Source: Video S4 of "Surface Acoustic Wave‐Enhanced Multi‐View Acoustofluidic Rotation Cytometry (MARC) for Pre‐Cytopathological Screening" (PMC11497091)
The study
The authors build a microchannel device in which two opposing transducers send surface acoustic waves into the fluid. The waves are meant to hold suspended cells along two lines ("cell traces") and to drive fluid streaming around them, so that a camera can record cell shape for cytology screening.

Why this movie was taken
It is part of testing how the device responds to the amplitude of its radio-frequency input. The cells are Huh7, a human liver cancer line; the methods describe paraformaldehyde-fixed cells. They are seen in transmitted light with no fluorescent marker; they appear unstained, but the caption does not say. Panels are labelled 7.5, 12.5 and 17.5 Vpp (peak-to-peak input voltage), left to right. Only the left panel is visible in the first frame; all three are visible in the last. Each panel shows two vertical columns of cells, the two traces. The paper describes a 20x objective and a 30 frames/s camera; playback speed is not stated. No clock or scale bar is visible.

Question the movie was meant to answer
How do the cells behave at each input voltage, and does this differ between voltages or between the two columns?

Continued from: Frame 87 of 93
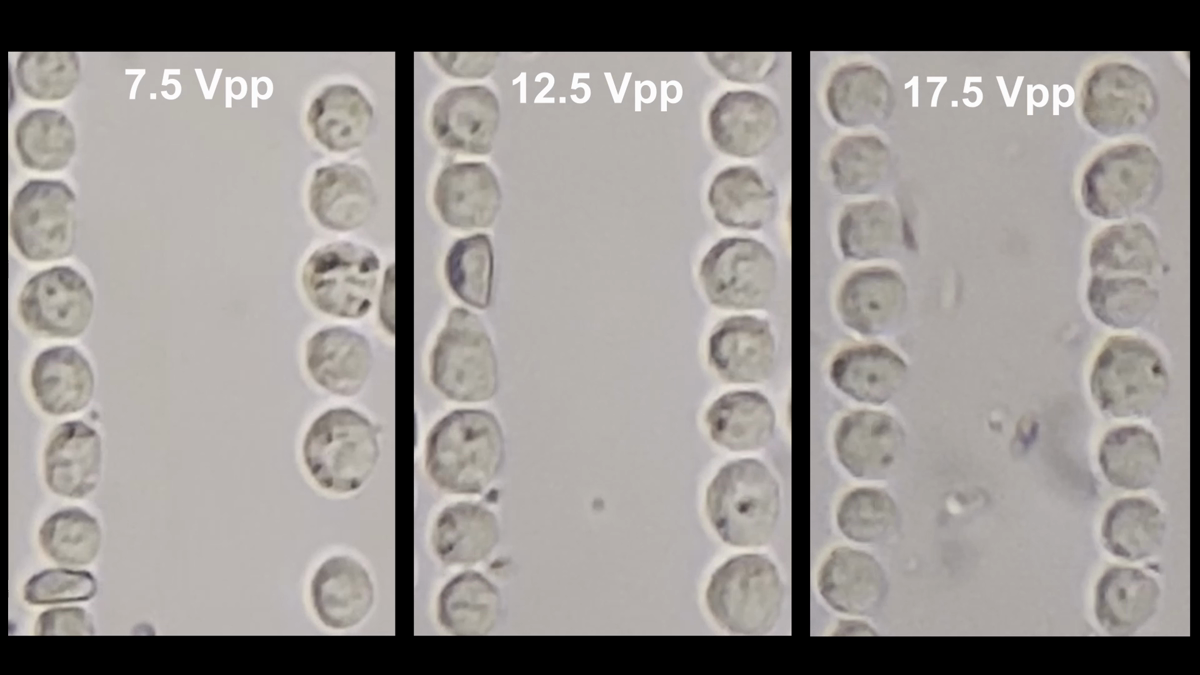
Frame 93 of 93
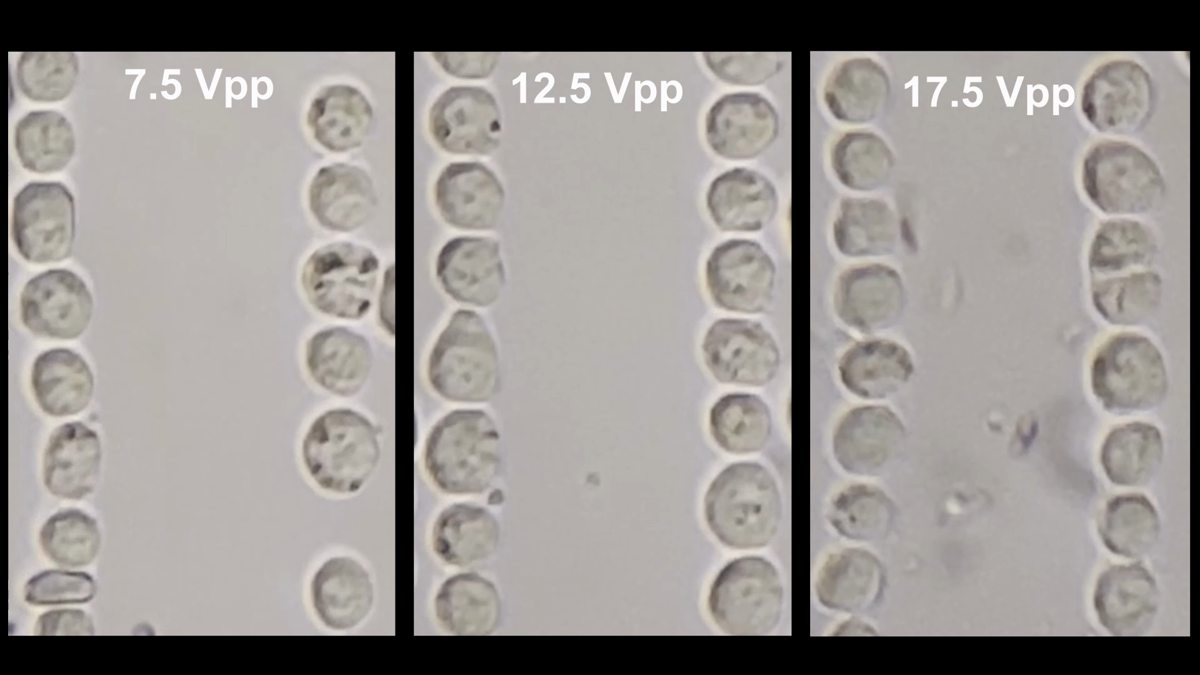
At 17.5 Vpp the Huh7 cells keep rolling fast while held in line to the end. In the right row, the cell below the doublet loses the dark inclusion on its outer rim, and a pair of spots appears near its middle a frame or two later. If these are the same contents, the cell made about a quarter turn in roughly three frames, close to the earlier rate. The left row's sixth cell carries a speck onto its gap-facing rim, where it projects briefly and vanishes. The doublet's outer speck disappears as inclusions emerge in its upper partner, and its interface now tilts slightly, suggesting some wobble about the row axis.

At 12.5 Vpp, the half-disc cell rounds out as before, and 7.5 Vpp shows almost no turning; both are replays.

Overall, higher drive gives faster rolling without loss of holding, consistent with stronger streaming torque. Both rows respond, the left slightly faster at 17.5 Vpp, but their relative direction stays unresolved. Each voltage shows different cells, and the 7.5 Vpp clip refreshes about three times less often than the others and is probably slowed, so its gap from 12.5 Vpp is exaggerated on screen.

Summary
Sound appears to hold suspended Huh7 cells in two rows while streaming rolls them. Radiation force typically draws dense cells to pressure nodes, and streaming drags their surfaces around. If the cells are fixed, as the methods indicate, all movement is passive. No clock is shown, so times are frame numbers.

Each voltage is one 31-frame clip. The 7.5 Vpp clip plays alone in frames 1–31 and restarts at 32 and 63; the 12.5 Vpp clip opens at 32 and restarts at 63; the 17.5 Vpp clip runs once, 63–93. At 7.5 Vpp the cells turn slowly and unevenly, the clearest marks moving through roughly an eighth of a turn or less, while the left row's third cell squares off near the end. At 12.5 Vpp inclusions cross cells from side to side, but no cell clearly completes a turn within the clip. A half-disc cell and a lasting pear shape suggest rigid bodies rolling about the row's line. At 17.5 Vpp whole patterns repeat: the doublet's dark mark returns after 15 frames. Rows creep, by up to about a third of a cell diameter at 12.5 Vpp, but are never scattered.

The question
The cells stay in line at all three voltages and roll faster as voltage rises. A turn takes about 14–16 frames at 17.5 Vpp and more than about 30 at 12.5; the same cells in Supplementary Video 1, whose voltage is not stated, repeat every 35–44 frames. Streaming speed is taken to rise with voltage squared in another surface-wave channel (PMC9077511), predicting about a twofold step between these two voltages; this is that or somewhat more.

The 7.5 Vpp clip needs care. It shows a new picture only about every third frame, and every fourth new picture jumps further, as every fourth frame does at 12.5 Vpp. It is therefore probably slowed about threefold. Compared picture for picture its cells still turn less than at 12.5 Vpp, so the order holds, but the gap is smaller than it looks.

Both rows roll. At 17.5 Vpp the left row is slightly faster, about 14–15 frames per turn against 15–16. The 12.5 Vpp clip is too short to test this, though most left-row cells are also faster in Supplementary Video 1. The rows' relative direction is unresolved, because near and far faces cannot be told apart. Each voltage shows different cells, and true playback speed is unstated.

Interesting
The 17.5 Vpp right row carries a pair sharing a flat interface that turns together through a full turn. They could be division siblings or cells that stuck together. I am fairly confident they are attached, but unsure why. DNA, tubulin and E-cadherin staining, or live imaging before fixation, would separate these.

Some cells have half-disc, pear-shaped or blocky profiles that recur or persist as they roll. Fixation may have preserved contact facets or protrusions, though the sound field could also deform cells. I moderately favour fixed shape, since the half-disc cell returns to its edge-on profile again and again in Supplementary Video 1. Comparing live and fixed cells, and imaging the same cells in three dimensions with sound off, would test this.

Dark inclusions differ greatly between neighbouring cells, most obviously at 7.5 Vpp. They may reflect uneven lipid storage, condensed chromatin or surface debris. That they travel with the cells is likely; their identity is a guess. Neutral-lipid, DNA and membrane dyes would identify them.

